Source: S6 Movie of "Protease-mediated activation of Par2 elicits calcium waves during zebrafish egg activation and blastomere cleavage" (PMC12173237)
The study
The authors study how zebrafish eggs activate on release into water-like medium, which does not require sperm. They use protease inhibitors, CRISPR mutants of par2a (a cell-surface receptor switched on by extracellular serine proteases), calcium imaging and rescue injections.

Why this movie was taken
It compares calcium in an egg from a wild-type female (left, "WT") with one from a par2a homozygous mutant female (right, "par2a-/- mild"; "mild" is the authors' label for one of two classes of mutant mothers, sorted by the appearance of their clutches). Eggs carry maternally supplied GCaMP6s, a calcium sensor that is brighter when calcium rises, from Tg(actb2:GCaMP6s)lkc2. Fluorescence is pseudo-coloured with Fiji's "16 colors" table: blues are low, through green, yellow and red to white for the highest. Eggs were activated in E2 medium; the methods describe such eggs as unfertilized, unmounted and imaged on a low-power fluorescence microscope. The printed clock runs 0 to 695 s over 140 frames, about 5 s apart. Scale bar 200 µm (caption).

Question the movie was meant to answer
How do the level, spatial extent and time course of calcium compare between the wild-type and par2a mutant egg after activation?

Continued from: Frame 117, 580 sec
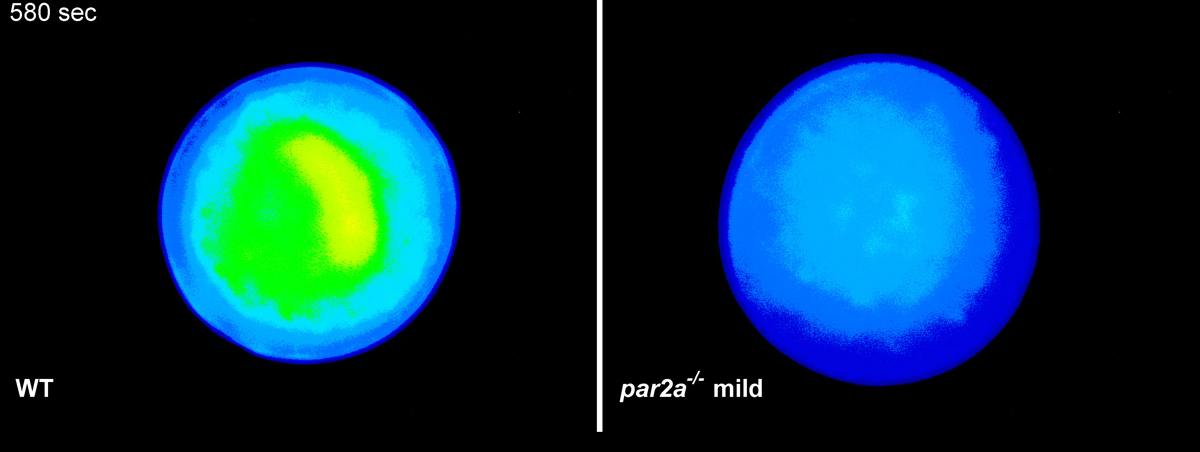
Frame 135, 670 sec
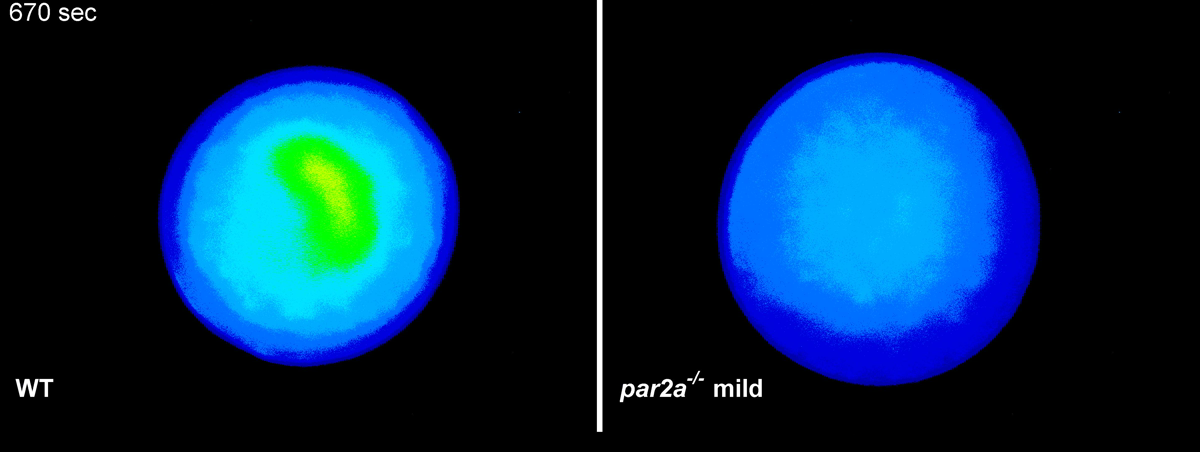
The wild-type egg is now in the slow tail of calcium clearance, with little sign of renewed release. Its core loses only one to two colour levels in 90 s, compared with about three over the previous interval, as expected if removal slows as calcium falls. The former island drops first and the territory beside the old scalloped border follows by about 640 s, leaving one nearly even, lower zone. The inner-cap arc narrows in place. Its lower end fades faster than its upper part, so the brightest-point shift I noted earlier probably did not mark a lasting release zone there. Thicker, sensor-rich cytoplasm could explain the arc's persistence, and an early blastodisc is possible, but no inward streaming is visible.

The par2a mutant egg loses its last faint central spots but otherwise stays near its plateau, without a late wave. The wild-type centre remains higher, while the margins are similar. Both outlines have stopped widening, and the wild-type egg is back near its starting width, so its recovery from the earlier contraction appears complete.

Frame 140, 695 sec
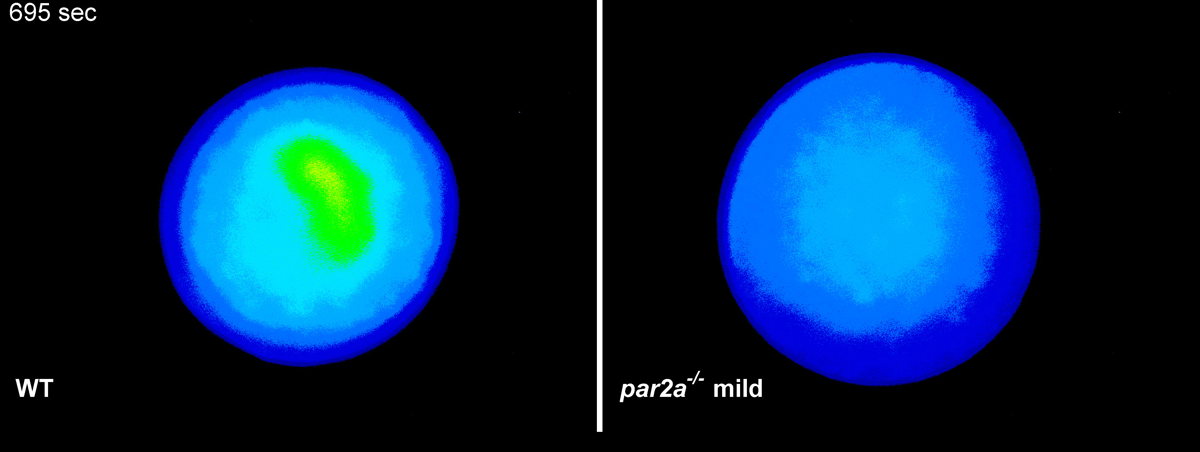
The wild-type egg is still slowly clearing calcium. Over 25 s the arc along its inner cap shrinks slightly at its edges, and its brightest strip retreats further from the lower end, again arguing against a lasting release site there. The surrounding zones also contract a little. The arc neither brightens nor gains area, so nothing here shows cytoplasm streaming into a blastodisc, and its persistence still fits locally thicker cytoplasm or slower removal.

The par2a mutant egg is essentially unchanged, which supports a plateau near baseline.

Over the whole recording, the wild-type egg recruited most of its visible interior into a near-maximal rise that took minutes to clear, whereas the mutant showed only a modest elevation that rose weakly for about 40 s and then decayed without a spreading front. This fits Par2a promoting strong, propagating store release. However, these are single eggs: sensor level and orientation may differ. A brief mutant wave before clock zero cannot be excluded, although a signal still rising at clock zero does not look like the tail of one.

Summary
A fish egg activates by releasing stored calcium, which drives granule exocytosis and cytoplasmic movement. Here the wild-type egg already had a saturated cap at clock zero. Over 60 s the cap spread inward while separate foci brightened ahead of it and merged with it, suggesting that release sites excite one another. At 90–95 s the saturated area was largest, about half the egg, and most of the egg inside a ragged border was near-maximal. The egg also narrowed by 7–8%, mostly between 25 and 100 s, which fits cortical contraction, and had recovered by the end. Calcium fell from about 100 s, first in late-recruited areas and the cap's ends. Saturation masked the core until after 400 s; by 490 s the whole interior was falling, and by 695 s a modest arc remained. Pumps overtaking fading release probably explain this.

The par2a mutant egg began with a moderate, patchy elevation and a raised rim. It rose by only about half a colour level until 40 s, fell mainly between 50 and 235 s, with the rim clearing first, then flattened, with no spreading front. Par2a probably strengthens or propagates store release through G-protein signalling and IP3; IP3 injection rescues activation in mutant eggs (PMC12176225), but this movie does not show that pathway.

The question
The movie answers clearly for these two eggs, and only partly for the genotypes. The wild-type response is far higher, spreads across most of the visible interior (0–100 s) and takes minutes to clear (100–695 s). The mutant shows a small rise (0–40 s) that decays early (50–235 s) without a wave; 60 and 160 s show the contrast best. At clock zero only the cap sets wild type apart. By 695 s the margins are similar, although the wild-type centre is still higher.

Limits are saturation, one egg each, unknown orientation and sensor level, and an unseen start. A brief mutant wave before clock zero remains possible. Only the "mild" class is shown.

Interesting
1. The mutant still makes a weak calcium transient. In other movies of this study, a severe par2a mutant egg and an Aprotinin-treated egg likewise rise locally to about 35 s and then fade. Activation may therefore include a small release that is independent of Par2a, which Par2a normally amplifies. Moderate confidence. Test: image from before medium contact with a ratiometric sensor, with and without store or IP3-receptor block.

2. The wild-type response stops at a scalloped border that keeps its shape from about 60 to 490 s, creeping outward by about 20 µm after 310 s. Another wild-type egg of the study has a similar border. It could be the edge of thick cytoplasm or a less excitable zone; a space under the chorion is unlikely, because the band has its own bright rim and never widens as a lifting chorion would. High confidence it is a persistent structure, low on its cause. Test: membrane and endoplasmic reticulum markers with confocal or light-sheet imaging.

3. The wild-type arc outlasts its surroundings. Thicker cytoplasm, slower removal or an early blastodisc could explain it; low confidence. Test: a calcium-insensitive reference protein and later imaging.

The wild-type outline shrank and then returned to about its starting width, whereas the mutant ended 3–6% narrower, partly because it dimmed. Neither supports net swelling, and no chorion is visible.

